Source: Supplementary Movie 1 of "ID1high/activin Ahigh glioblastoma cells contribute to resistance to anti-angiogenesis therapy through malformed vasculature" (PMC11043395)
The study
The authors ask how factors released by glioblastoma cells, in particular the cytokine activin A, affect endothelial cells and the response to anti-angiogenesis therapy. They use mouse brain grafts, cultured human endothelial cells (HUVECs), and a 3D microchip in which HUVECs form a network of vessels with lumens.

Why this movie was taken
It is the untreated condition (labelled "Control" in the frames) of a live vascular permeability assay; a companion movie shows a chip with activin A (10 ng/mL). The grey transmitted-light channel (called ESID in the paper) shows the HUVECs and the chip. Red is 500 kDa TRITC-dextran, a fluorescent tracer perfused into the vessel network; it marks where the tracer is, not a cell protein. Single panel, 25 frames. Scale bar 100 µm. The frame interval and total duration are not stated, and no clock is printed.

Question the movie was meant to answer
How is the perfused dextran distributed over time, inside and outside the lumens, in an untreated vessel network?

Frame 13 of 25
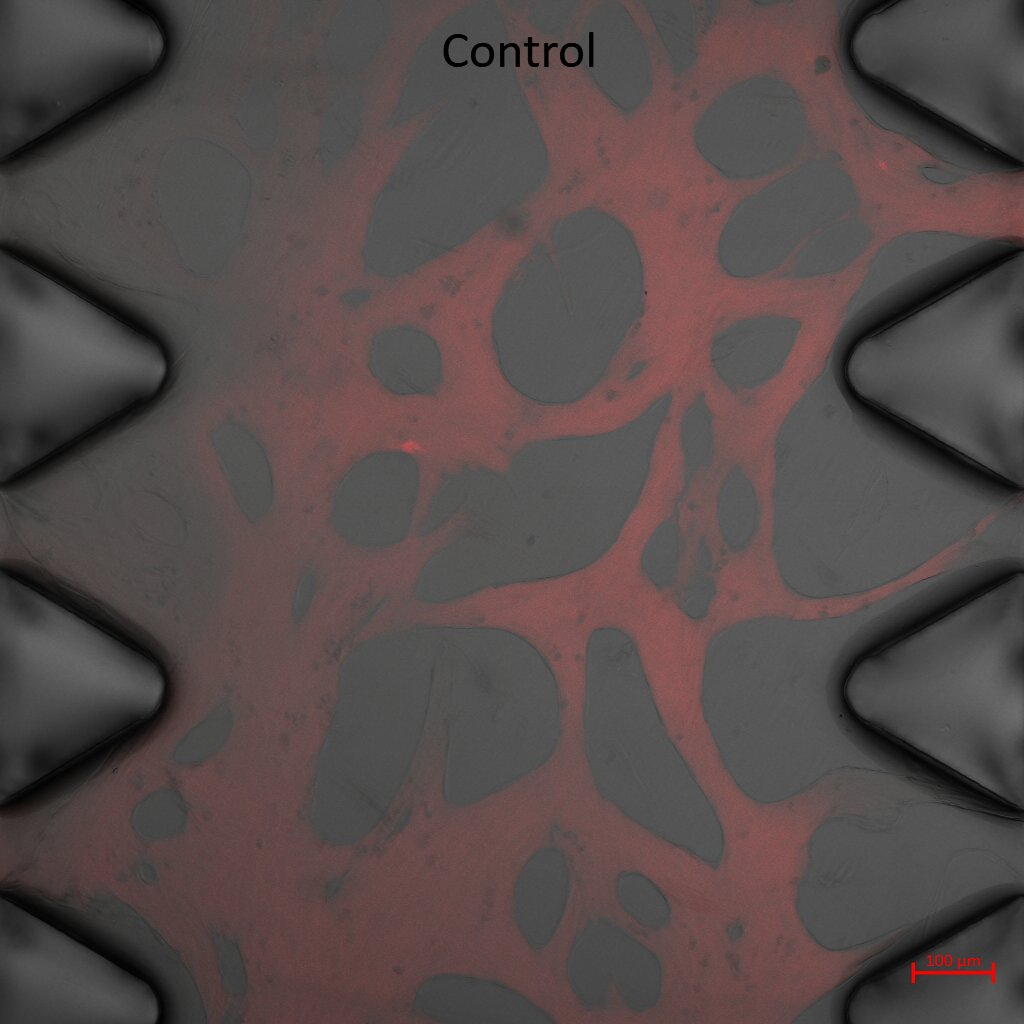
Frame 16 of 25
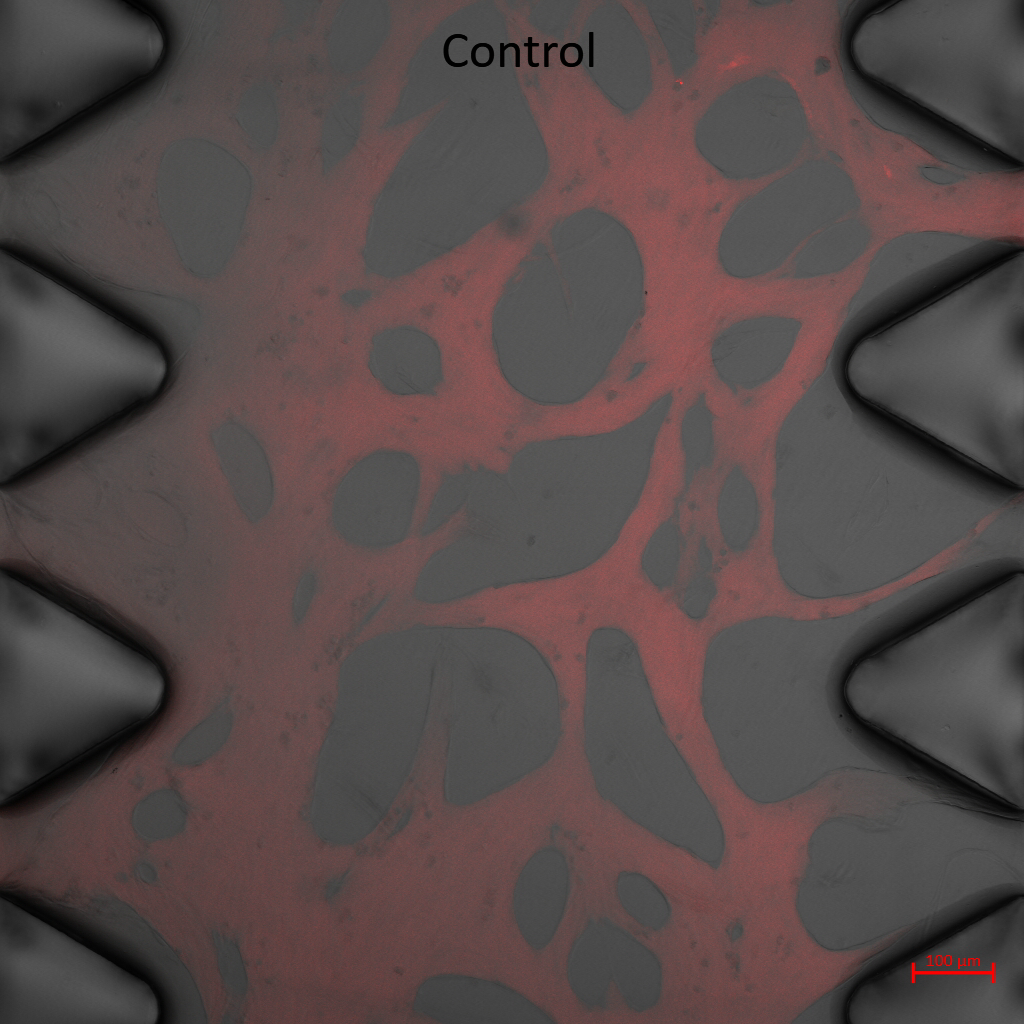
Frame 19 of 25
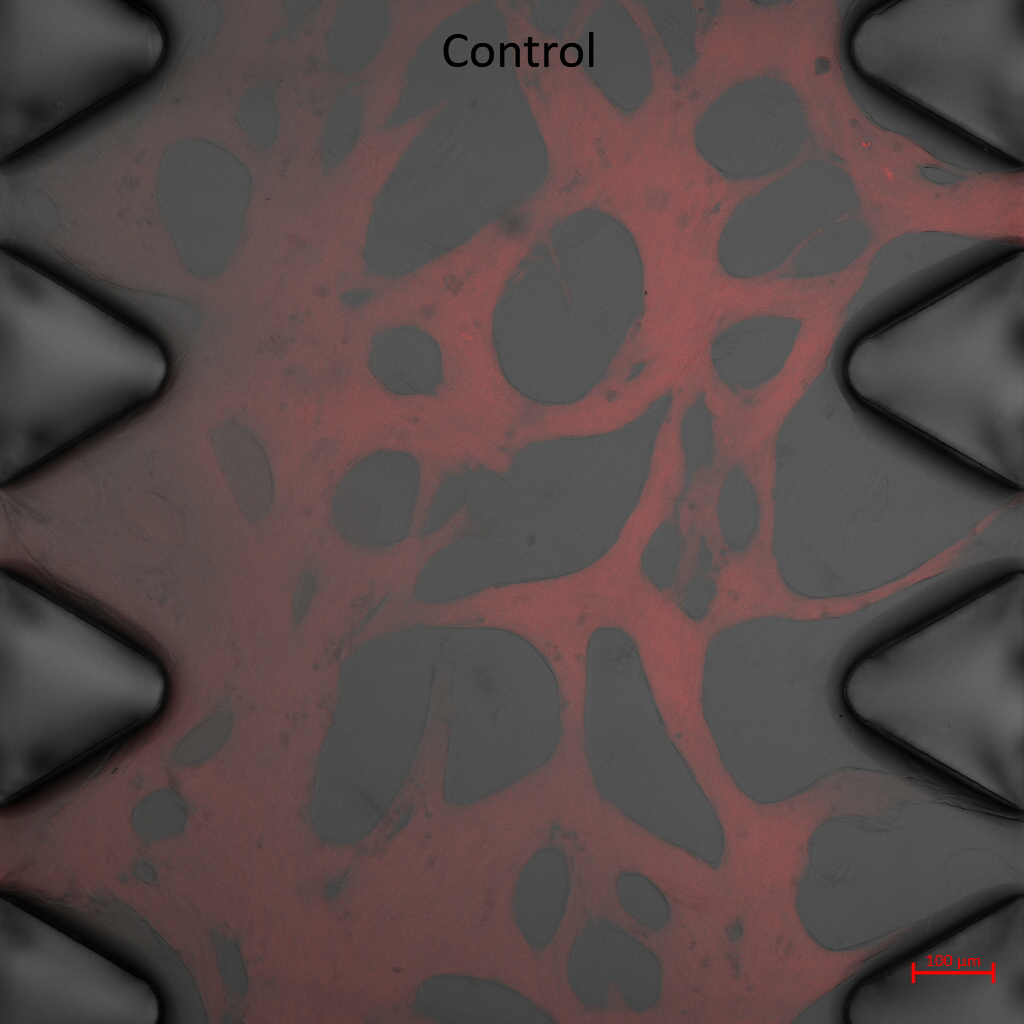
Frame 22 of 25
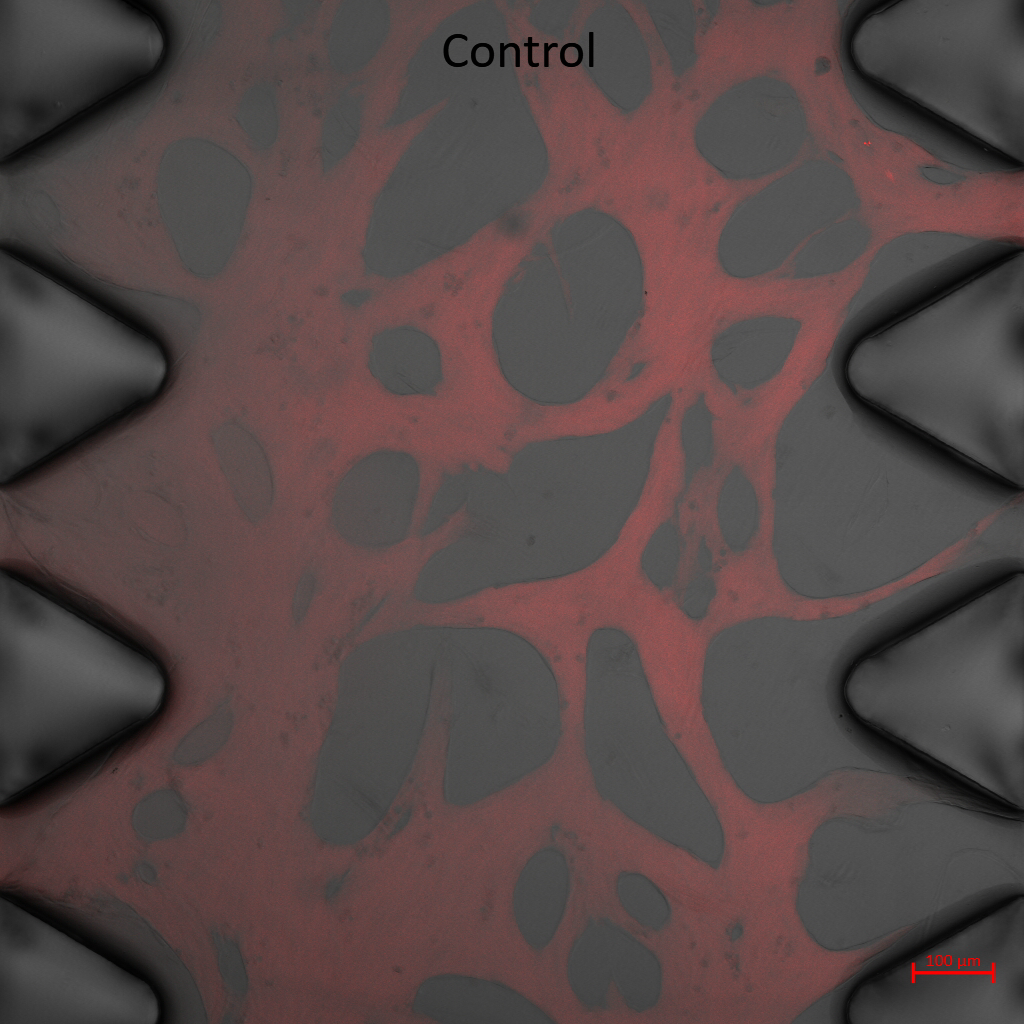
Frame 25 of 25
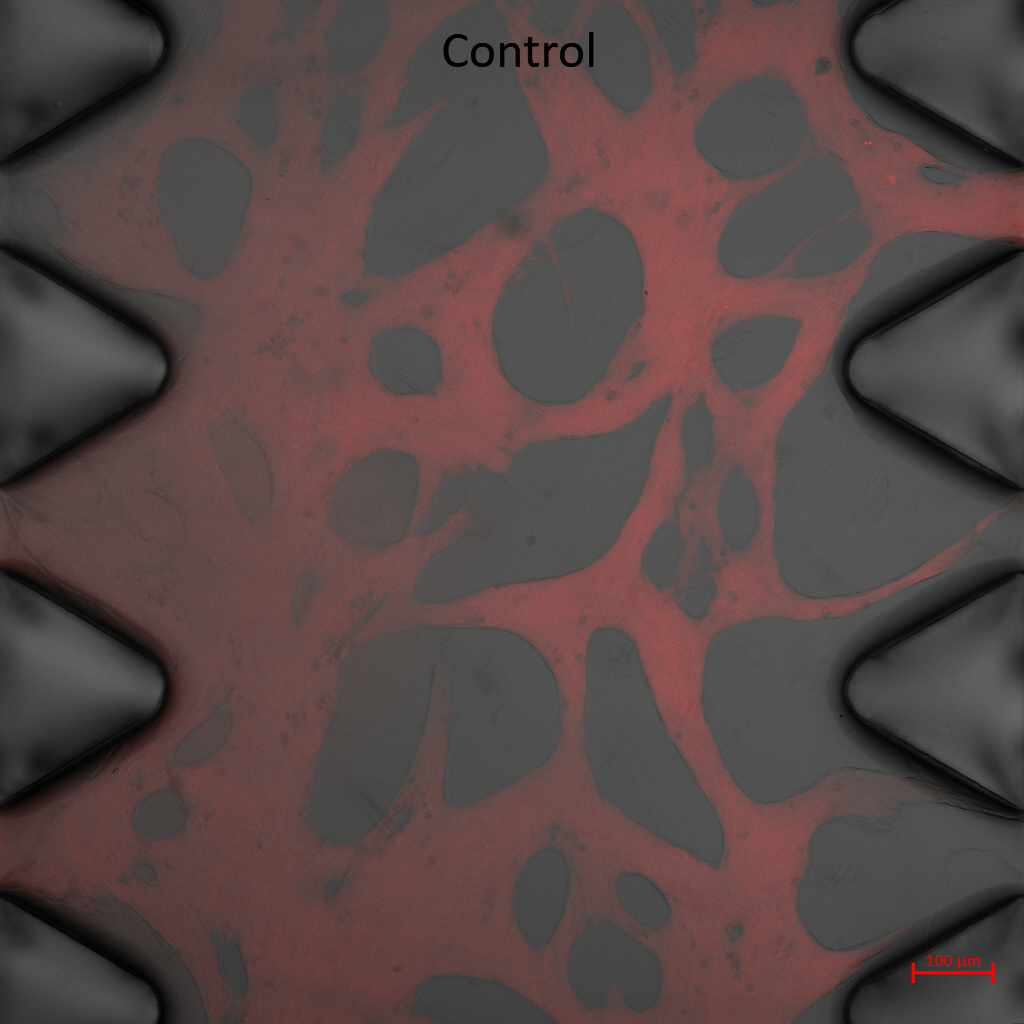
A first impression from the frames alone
Dextran enters matrix as a front moving inward from the far side, not from the brightest, longest-exposed lumens. Seen: islands gain tracer in order of distance from the far posts. The elongated island comes first (from about 14), then small lower-far islands, the round island (about 18-19), the edge of the large island (about 20-22) and the tip of the angular island (by 25). The round and large islands are brighter on their far-facing sides. Islands beside the brightest inlet-side lumens stay dark. Established: if wall permeability were uniform, flux would follow lumen concentration and exposure time, so inlet-side islands should fill first. Inference: extravascular signal here is set by far-edge entry through the gel, or by locally leaky far-side vessels. A whole-field 'outside vessel' intensity would then partly measure edge entry rather than endothelial permeability, which matters for comparison with activin A.

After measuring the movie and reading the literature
Tracer enters gel from the chip's far side
In two vessel-on-a-chip leak movies, dye reached the gel between vessels mainly from one side of the chip, not beside the brightest vessels, so an average "outside vessel" signal may partly measure how near the field is to that side.

What could not be tested comes first: the far channel, the depth of the gel and the endothelium at the gel face are not imaged, and there is one chip per condition. The cause below is inference.

If vessel walls were equally tight, gel beside the brightest, longest-filled vessels should gain tracer first. In the control movie it does not: 0 of 13 closed gel islands in the right half filled, against 4 of 9 in the left half. Island level did not rise with exposure of the neighbouring vessel (rho -0.41, p=0.06).

The order is as the first reader described for the named islands. Tracer appears in an open gap between two left-hand posts (frames 10-11), then in the elongated island (14-15), small neighbours (16), the round island from left to right (18-20), the left edge of the large island (20-21) and the tip of the angular one (22). But distance from the far posts is the wrong rule. Five of nine left-half islands stayed below threshold, and the top-left island and pockets beside the posts stayed nearly dark. A blind search for a source point picks the left edge at that one gap.

Until frame 8-9 the vessel beside the gap held tracer while the gap read zero. The gap then rose, slightly earlier at its outer edge, and two closed islands inside it rose in step. This suggests a poorly sealed gel mouth with spread through gel out of the imaged plane. Two measurements weaken it: a vessel source with a free delay fits nearly as well, and only 2 of 4 filled islands are brighter on the far side. Late-opening leaky vessels at the far side remain possible.

The activin A movie repeats the bias less cleanly. All 9 left-half islands filled, and 7 of 15 in the right half, some showing signal from the first frames, probably partial lumens. Twelve of 16 filled islands are brighter on the left, and one was crossed from left to right at frames 1, 3 and 6. The earlier front cannot be attributed to activin A from one chip.

The paper plots non-vascular intensity and reports more leakage with activin A, without direction or timing. Its methods describe seeding endothelium in the media channels only for its other chip design. Another group seeded the side so tracer would enter only through lumens. So this is a known hazard in a new case. It does not overturn the paper, which also uses fixed chips, TEER and transwells, but in these two movies whole-field intensity is not a clean measure of wall permeability.

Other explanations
1. Locally leaky far-side vessels, perhaps opening late. For: a delayed lumen source fits. Against: needs delayed openings ordered by distance from the gap; the vessel beside the gap held tracer for about eight frames. 0.25.
2. Uniform walls, lumen exposure sets flux. For: signal is higher overall with activin A. Against: level does not rise with exposure (rho -0.41 and -0.20); no early accumulation. 0.03.
3. Haze, partial lumens or display clipping. For: edge bleed and frame-1 signal in some activin islands; weak signal can be clipped to zero. Against: islands beside the brightest lumens stay below 1; the elongated island rises faster than lumen next to it (1.8 vs 1.1 per frame). 0.07 as the main cause.
4. Interstitial flow carrying leaked tracer inward. Fits the order; may act together with the best explanation; not separable here.
5. The gap is a tracer-filled vessel mouth and islands fill through its wall. Against: the two islands inside it fill in step with it. Not excluded; shares the remaining probability with 4.

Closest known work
Nearest: PMC5556097 (opened): dextran given before lumens opened made a linear gradient in fibrin from the media channel; with endothelial cells seeded along the side, tracer enters "through the lumen exclusively, and not through the fibrin hydrogel". Same: gel-edge entry and its prevention. Left as new: a far-side sequence during a permeability assay, in a control and an activin A chip.
PMC12821219 (opened): modelled vessel plus interstitial flow, fluid leaving and re-entering networks, more with IL-1beta. No tracer front in the passages read.
PMC6208892 (opened): pillar chip, RITC-dextran, coefficient across the wall in five regions. No far-edge entry in the passages read.
PMC8705798 (opened): HUVEC monolayers on both gel side walls; ion conductance. No tracer front in the passages read.

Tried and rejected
Distance to the far posts as predictor: fails for the top-left island and post pockets. First segmentation merged the left gap with the background. Bleed subtraction scaled on frames 1-8 over-corrects islands that fill early in Movie 2; replaced by ratios, then by island cores. Whole-island ratios gave 5 filled control islands; the fifth (x 230) fell to 0.097 in its core and has a steep edge gradient, so it is treated as bleed. An upper-left source guessed for Movie 2 was not the best one. Left-only source scan in Movie 2 (n=6) was uninformative. My earlier statement that right-side activin islands stay dark rested on three chosen points; the full count is 7 of 15 above 10%. Eight literature searches found no report of this front.

